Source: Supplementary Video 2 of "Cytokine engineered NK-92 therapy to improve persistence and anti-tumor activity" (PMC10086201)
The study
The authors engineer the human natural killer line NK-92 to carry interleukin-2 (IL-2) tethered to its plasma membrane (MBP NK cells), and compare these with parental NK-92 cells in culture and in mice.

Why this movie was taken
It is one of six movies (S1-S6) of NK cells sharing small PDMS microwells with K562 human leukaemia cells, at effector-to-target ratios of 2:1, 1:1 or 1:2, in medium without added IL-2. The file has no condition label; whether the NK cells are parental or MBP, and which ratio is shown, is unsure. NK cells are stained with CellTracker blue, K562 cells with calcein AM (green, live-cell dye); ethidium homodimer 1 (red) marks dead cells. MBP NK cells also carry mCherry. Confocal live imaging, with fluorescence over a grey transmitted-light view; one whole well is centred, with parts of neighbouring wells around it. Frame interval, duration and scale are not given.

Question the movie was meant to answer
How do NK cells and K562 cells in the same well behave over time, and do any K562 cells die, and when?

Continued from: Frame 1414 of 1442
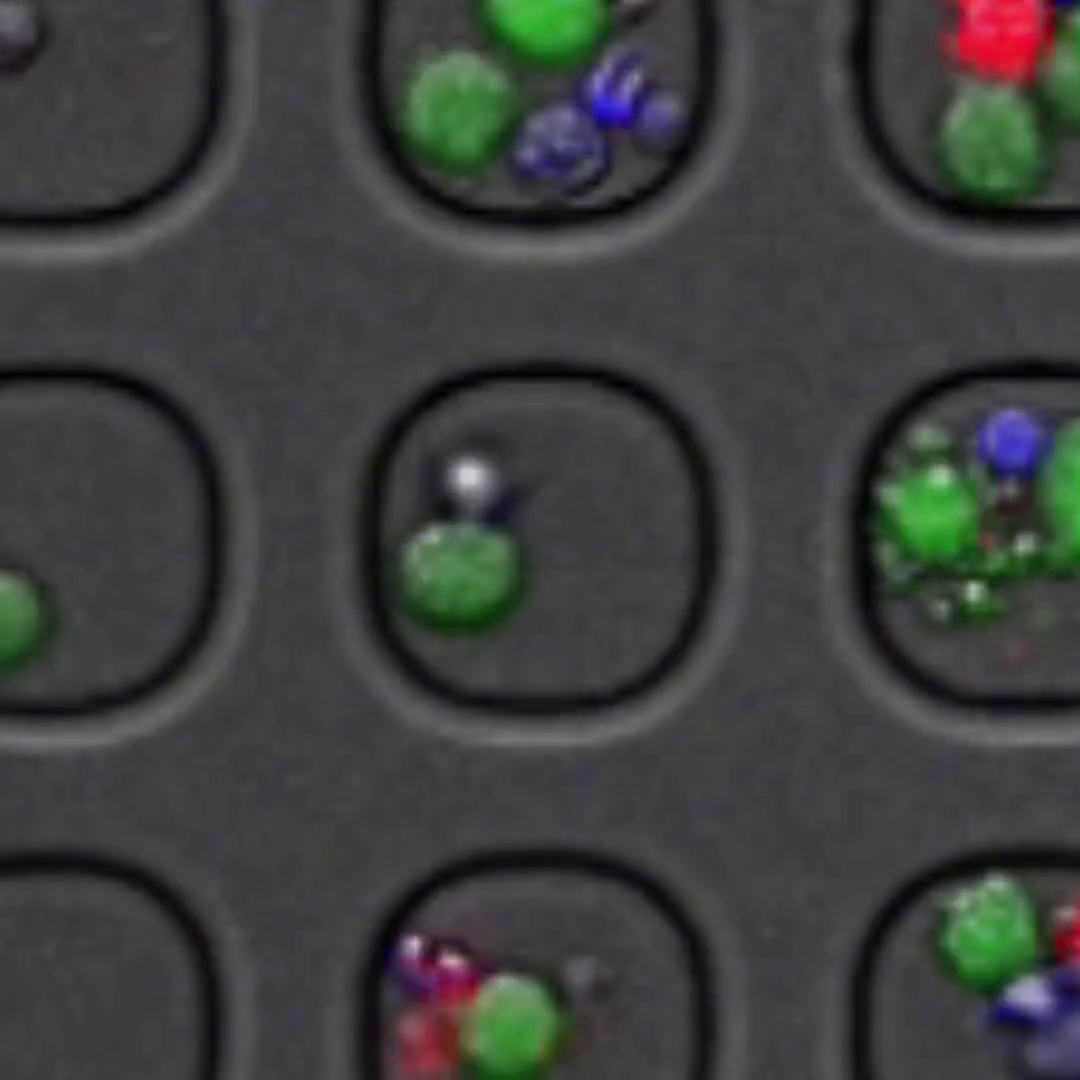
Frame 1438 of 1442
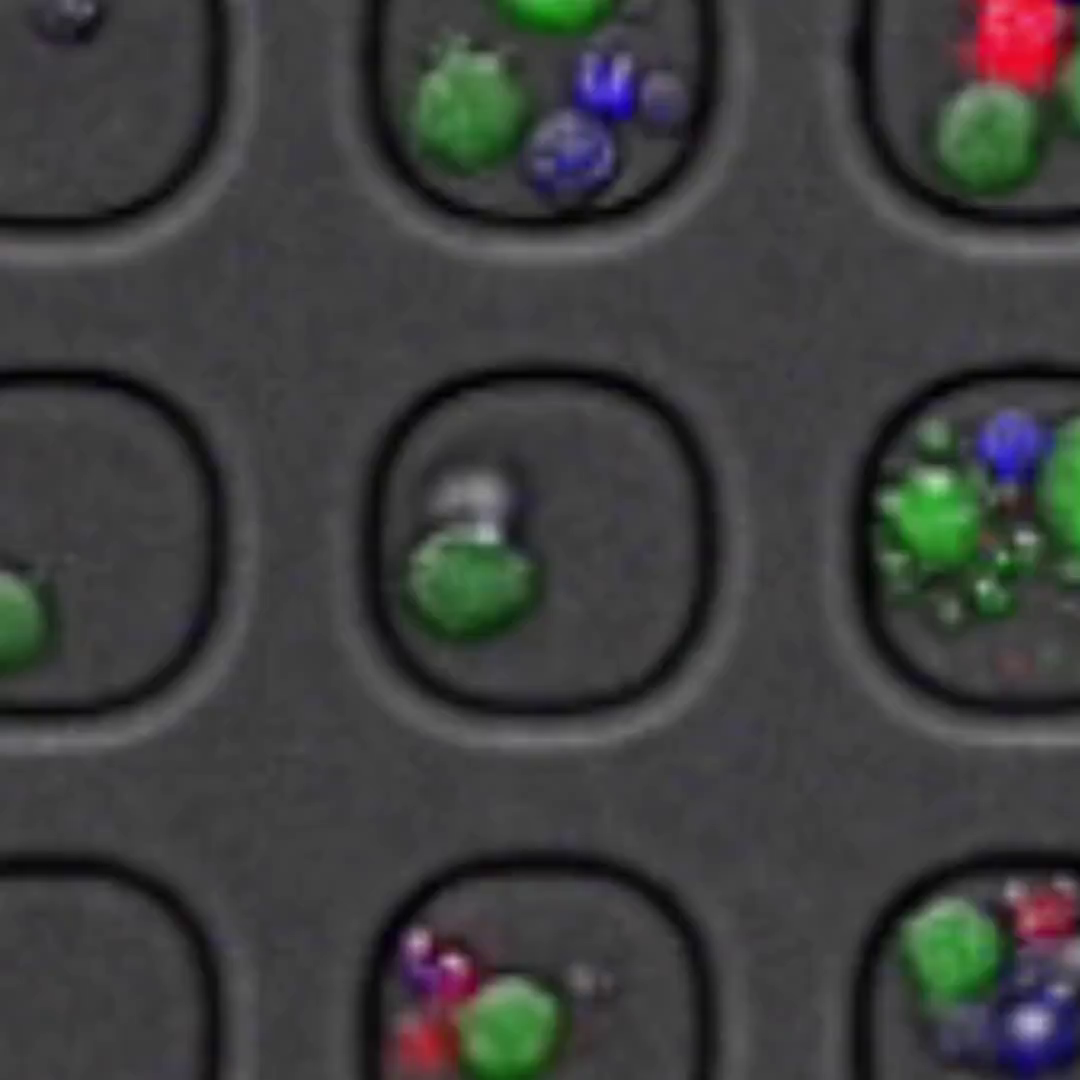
The NK-92 cell in the central well lowers its knob and spreads into a broader, pale body arched over the K562 target, still joined by a narrow stalk. Its hold therefore lasts to the end of the movie, probably through adhesion at a small contact while actin reshapes the rest. The K562 cell becomes more angular at its shoulders, as under a shifting pull, but keeps calcein and excludes ethidium. This target has outlived a contact present from the start; whether granules were never released or the target resisted them can't be seen.

Next door, the apoptotic fragments remain distinct, calcein-positive globules around a bright lobe, so most of their membranes still appear sealed; the reddish specks remain ambiguous.

In the crowded well, the K562 cell moves away from the ethidium-positive body and looks smoother, weakening my early-blebbing reading. The live K562 cell in the well with the compact NK cells shows small surface projections, as it has repeatedly since the start without breaking down, so reversible ruffling is likelier than blebbing.

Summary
An NK cell normally kills by adhering to its target and delivering perforin and granzymes into the contact. The central well shows adhesion without visible killing. The movie holds 60 separate images, each repeated for about 24 frames. One NK-92 cell, probably alone with one K562 cell, keeps contact in all of them. It repeatedly spreads and contracts: covering the target at frame 220, lying ragged along its flank at 391, extending a knob-ended tail at 634, and holding on by a narrow stalk at 1438. The K562 cell stretches and rounds as this hold shifts, but keeps calcein and excludes ethidium.

Next door, an NK cell lies between two K562 cells. One target grows surface spikes, becomes lobed between frames 319 and 367, is blebbing at 391, and is a field of globules around a larger lobe by 1438. This is probably apoptosis with mostly sealed membranes, since the globules still hold calcein. Its partner stays smooth. In a third well, an immobile, globular NK remnant gradually takes up ethidium, mainly from about frame 760, while the K562 cell beside it keeps calcein. Frame interval is unknown, so these times are frame numbers only.

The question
The movie answers partly. In the central well the answer is clear: the NK cell stays motile and in contact, and the K562 cell shows no sign of death by frame 1438 (frames 1, 220, 391, 634, 1438). One neighbouring K562 cell very probably dies, starting between frames 319 and 367 and obvious at 391, though I saw no clear ethidium entry. NK contact makes NK killing plausible, but spontaneous apoptosis isn't excluded. The NK remnant is the one body seen to turn ethidium-positive; other corpses were already dead when first seen. In the companion movies 1 and 3 the central targets also survive, whereas in 4-6 they lose calcein and then gain ethidium. In movie 5, also one NK cell with one K562 cell, calcein drops out between frames 367 and 391 and ethidium builds up afterwards, so this pair of dyes can report death. That grouping would fit parental cells here, but only if tethered IL-2 improves killing. mCherry doesn't help, since none is evident in the NK cells of any of the six. The condition and any IL-2 effect remain unproven.

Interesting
1. The central NK cell never clearly detaches from a target that survives. Killer T cells that kill poorly hold prolonged synapses (PMC9299089), so this may be a stalled attack. However, IL-2-activated NK cells also crawl over targets and stay attached far longer than resting ones (PMC3945532), so long contact alone doesn't show failure. Contact is well supported; stalling is a guess. Imaging granule polarisation, CD107a and target caspase-3 would test it, as would comparing contact times for killed and spared targets.

2. Apoptotic K562 fragments still hold calcein more than 1,000 frames (over 40 images) after blebbing, unlike the companion target that lost calcein within one image step. In other microwell work, about half of slowly dying targets blebbed while leaking calcein only partly (PMC2980494). Scoring by calcein and ethidium would therefore count this kind of death late or miss it. I am fairly confident of this; adding annexin V and a caspase reporter would measure the delay.

3. The central NK cell loses over 90% of its CellTracker signal between frames 562 and 706, yet keeps moving. Motile NK cells elsewhere in this movie and in the companion movies fade too, while the rounded NK cell next door stays bright much longer. Contact with this target is therefore not the cause. Dye export or breakdown in active cells, bleaching, and thinning or focus could all contribute. The fading is clear but its cause is not. Z-stacks, a genetically encoded label and efflux inhibitors, with unexposed controls for bleaching, would separate these.

